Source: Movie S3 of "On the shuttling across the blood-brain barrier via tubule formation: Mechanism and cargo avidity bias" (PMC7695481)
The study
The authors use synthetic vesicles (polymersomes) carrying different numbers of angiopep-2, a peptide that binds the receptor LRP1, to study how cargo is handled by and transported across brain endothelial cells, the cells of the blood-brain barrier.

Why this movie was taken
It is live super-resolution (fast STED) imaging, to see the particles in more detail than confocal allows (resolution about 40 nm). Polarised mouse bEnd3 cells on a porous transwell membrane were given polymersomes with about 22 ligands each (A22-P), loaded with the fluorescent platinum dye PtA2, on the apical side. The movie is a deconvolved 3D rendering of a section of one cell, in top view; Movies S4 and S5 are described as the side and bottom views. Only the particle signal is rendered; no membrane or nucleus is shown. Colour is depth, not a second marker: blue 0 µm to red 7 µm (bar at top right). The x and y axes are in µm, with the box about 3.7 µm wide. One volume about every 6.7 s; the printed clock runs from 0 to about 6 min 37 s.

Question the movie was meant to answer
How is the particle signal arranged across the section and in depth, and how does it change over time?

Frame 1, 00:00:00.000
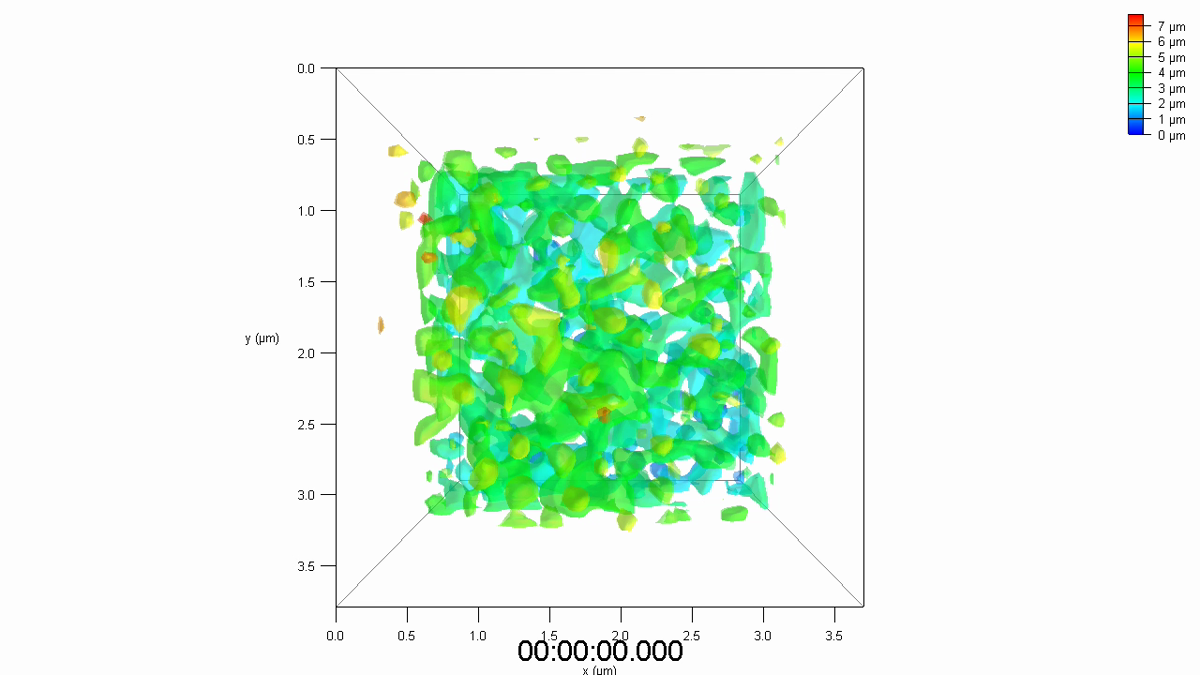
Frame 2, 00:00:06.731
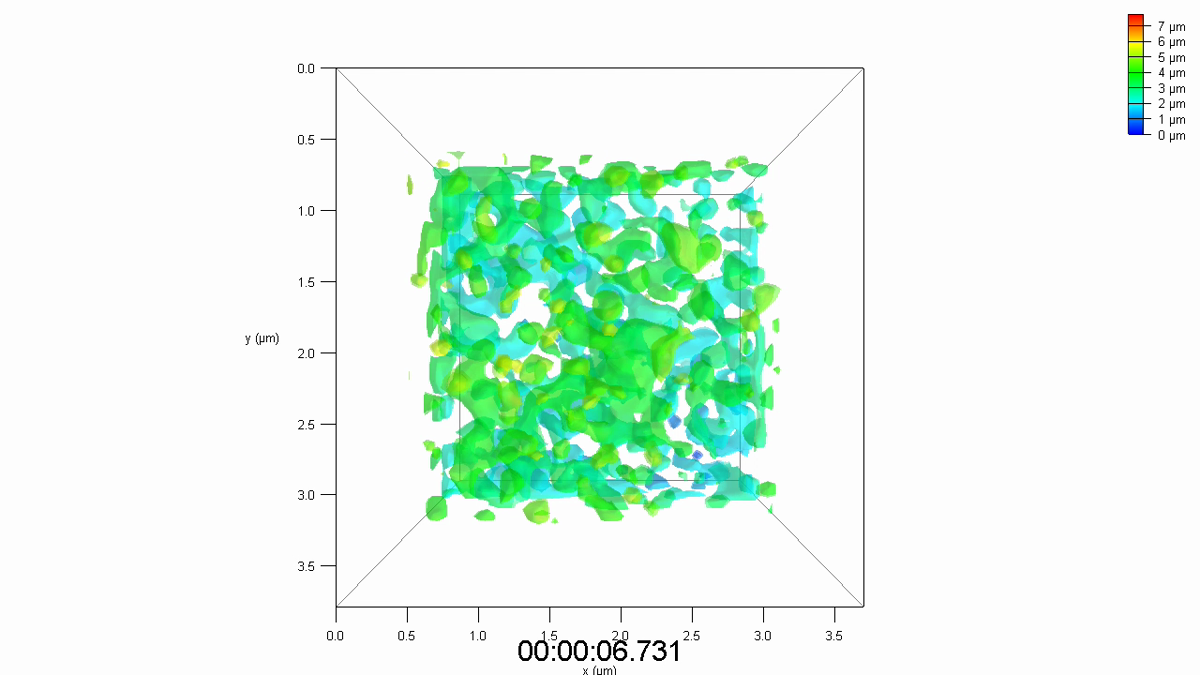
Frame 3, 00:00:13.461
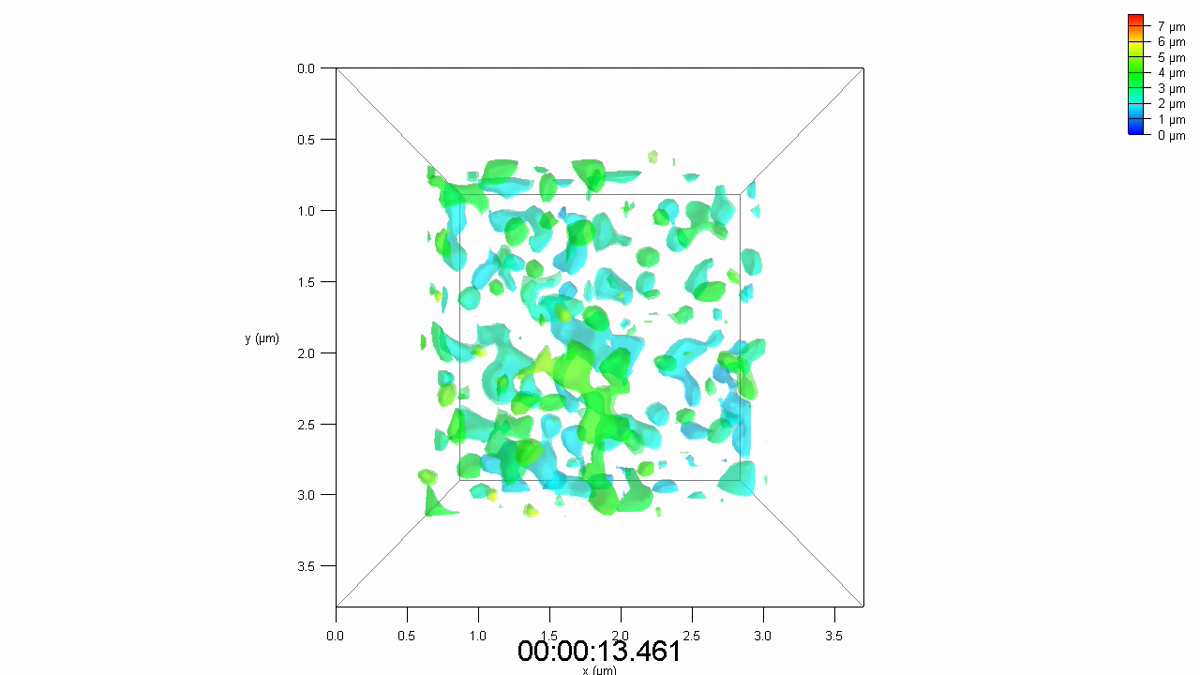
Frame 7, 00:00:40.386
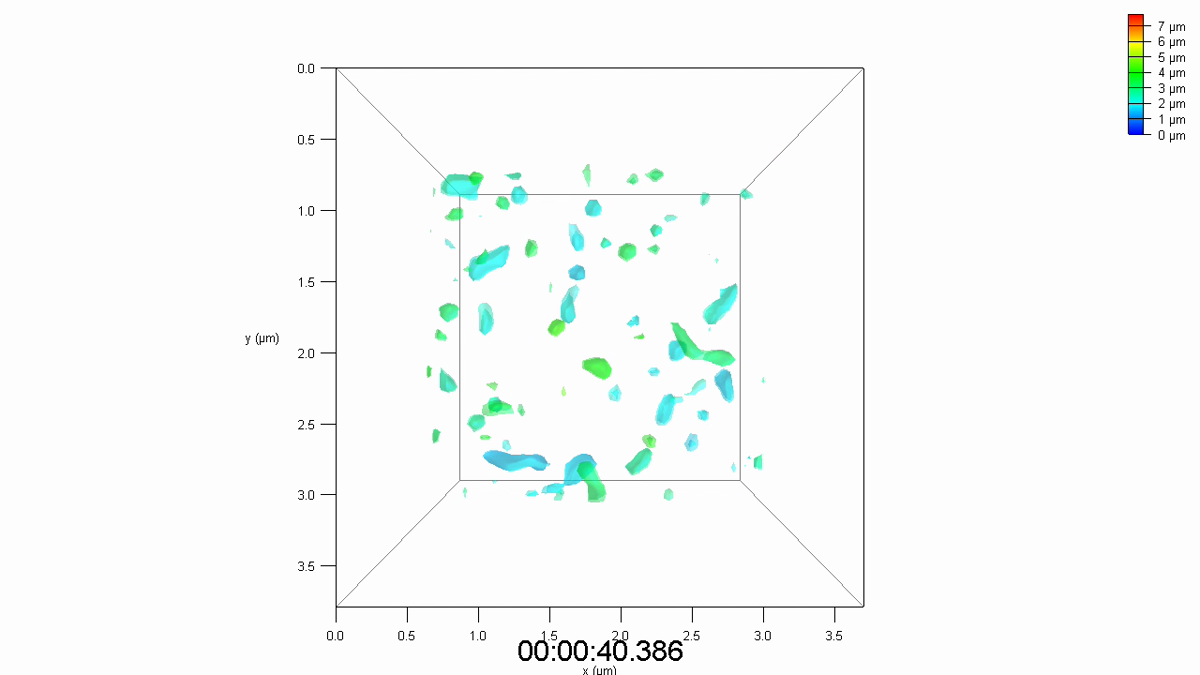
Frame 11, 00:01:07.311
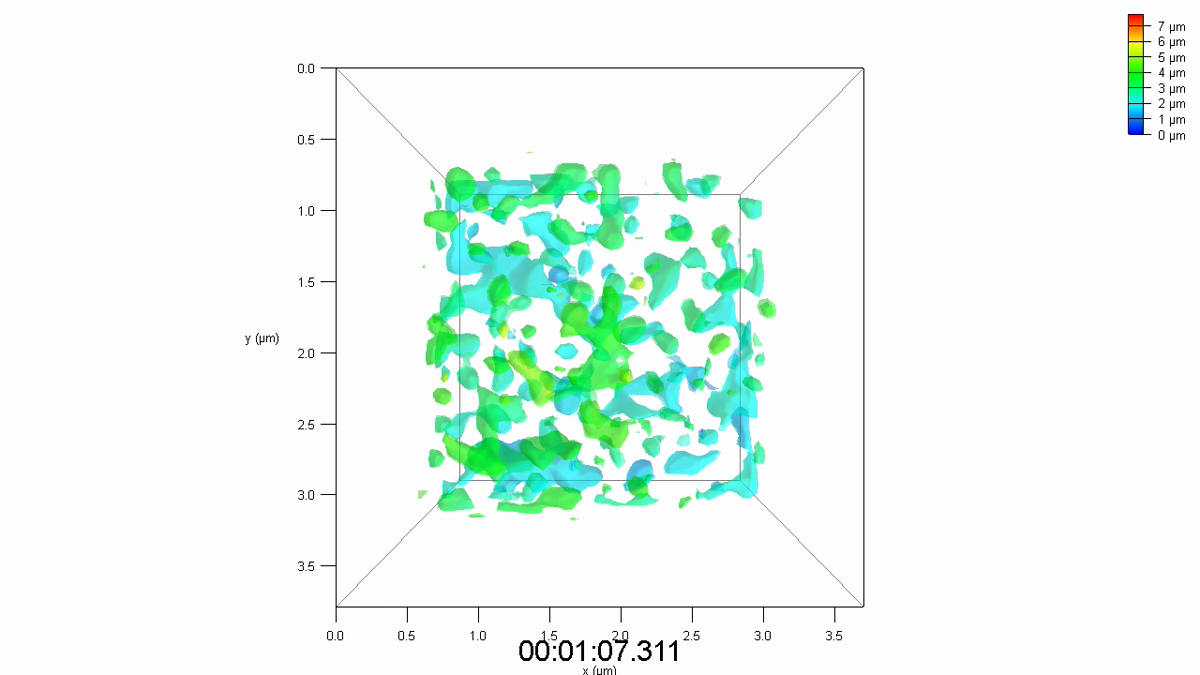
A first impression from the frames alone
Fine outlines are lost within one volume while the coarse cargo map persists. Seen: few bodies can be matched 6.7 s apart, yet cargo keeps returning to the centre and low edge and stays scarcer in one quadrant. Inference, three readings: carriers remodel or move faster than the sampling; mobile polymersomes jostle inside a stable but unlabelled membrane network, so each volume catches different fragments of it; or much of the fine shape is deconvolved photon noise on a smooth real distribution. The second would be an unusual and important view of a cargo-filled network. The third would undermine the tubule shapes.

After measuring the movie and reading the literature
Fine "tubule" shapes do not outlast one scan
In one super-resolution recording of one brain blood-vessel cell, the small tube-like shapes made by drug-carrier particles are almost all different from one 7-second scan to the next while a blurry map of strong and weak signal stays fixed, so they are more likely noise or very fast cargo than tubes that can be followed, though these data cannot say which.

The cause is untested: telling noise from fast motion needs raw counts, fixed cells or sub-second scans, and the paper supplies none. What follows rests on one recording of one cell.

Brain endothelial cells were fed synthetic vesicles and scanned by fast STED every 6.7 s. The paper reads the bodies as tubules that grow, pinch off and cross. Does a body survive to the next volume?

Mostly not. Fine correlation between successive volumes is 0.024, against 0.011 for volumes one to two minutes apart. Only 3.7% (green layer) and 4.6% (cyan layer) of bodies find a similar partner in the next volume, against 3.5% and 4.6% in later ones. The same matching between top and bottom renderings of one volume finds 51-54%, and 74-76% in sparse frames, so the method sees bodies when they are there.

The coarse map, in contrast, is fixed. Odd and even frames agree at 0.99 for coarse structure; the upper-right region is below average in 52 of 52 usable frames and the low-centre region above in 51 of 52. The average shows patches and a hole, not a fine network. Total amount swings nearly in unison across the field and both depth sheets.

Some results go the other way. A small likeness to the next frame remains after matching for fill, and green bodies in sparse frames match at 4.7% against 2.3% later, from 8 frame pairs. Some structure may last one interval, and a few real slow tubules are not excluded.

Three models reproduce the near-flat fine correlations: a fixed smooth object with few photons plus deconvolution, carriers diffusing at 0.01 um2/s or more in a fixed map, and bodies remade about every 2 s. Stationary bodies living 15-110 s give 0.45-0.73 and do not fit. The paper's stage times, from its confocal data, are about 13-160 s. I favour noise on a real smooth map (about 0.55), given resonant scanning and Huygens deconvolution.

The paper does not report this. Fig. 6C links bodies over six volumes as one tubule, apparently at a low-edge spot that exceeds its surroundings in 56 of 60 frames. There, fine correlation between successive frames is within about 1.3 SD of unrelated frames, though broader likeness rises to 0.40 in one pair. This weakens the frame-to-frame linking, not tubules seen by other methods. The nearest paper on the cause (PMC5553083) concerns Huygens and weak confocal signal; no reanalysis of this movie was found.

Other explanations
A) Mobile cargo rearranging inside a fixed compartment (about 0.27). For: simulated carriers diffusing in a fixed weighted map at D of 0.01 um2/s or more also give flat fine and mid correlation (0.000/0.003 and 0.089/0.069 at 0.01). Against: no network in the mean; no membrane label. Pixels cannot separate it from noise.
B) Carriers remade within about 2 s at favoured sites (about 0.13). Immobile bodies of 2 s lifetime give 0.029/0.006 fine and 0.11/0.075 mid, close to the movie; 5 s gives 0.166 and 15 s 0.452 at fine lag 1, too high.
C) Most bodies being slow, trackable tubules (about 0.05). Stationary bodies living 110 s give 0.73 at fine lag 1; D 0.0003-0.001 gives 0.32-0.09; observed 0.024. Fig. 5 of the paper gives clustering mean 13.5 s, tubulation 20-160 s, fission mean 110 s, crossing about 15 s; such bodies should be recognisable 6.7 s later unless they also roam quickly. A few slow tubules among many transient bodies are NOT excluded.
D) Drift: rejected; map fixed, lag-1 cross-correlation peak 0.031 at (0,2) px.
E) Rendering or matching failure: rejected by same-time S3-S5 agreement.

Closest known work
PMC7695481 (opened): same data; reads fine bodies as tubules 100+/-20 nm wide followed over 33 s; no persistence test. Nearest on cause, PMC5553083 (opened, passages): Huygens on very weak confocal 4D data erases real structures, and smooths uneven low-signal shapes; same software and regime, but confocal, and about loss rather than spurious shape. PMC11688427 (not opened, abstract opening): deconvolution limited by noise. PMC8882007 (opened, passages): syndapin-2 tubules about 500 nm wide in brain vessels; no live STED persistence test in the passages. PMC7765129 (opened, passages): review of tubule transport and older EM networks. No search found a reanalysis. Left as new: only the measurement, in this one recording, that fine outlines do not carry over while the coarse map does.

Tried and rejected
Drift; rendering or matching failure; fill similarity as sole source of lag-1 likeness (a check leaves a 2-3 SE remainder); significant periodicity of fill; a fine network in the time average. Wider matching radius of 20 px to catch moderate movement: lag 1 17.4+/-1.4% vs 15.3% later (green), 18.2+/-1.2% vs 19.6% (cyan), so no clear gain. One fast-carrier simulation pinned carriers by rejecting large steps; redone with substeps. Body width against z-step inconclusive. Confocal S1: still membrane gives 0.69 at lag 1, cargo 0.047 falling to 0.004 by lag 10; other scale, loose comparison only. Not possible here: raw counts, fixed cells, sub-second scans.

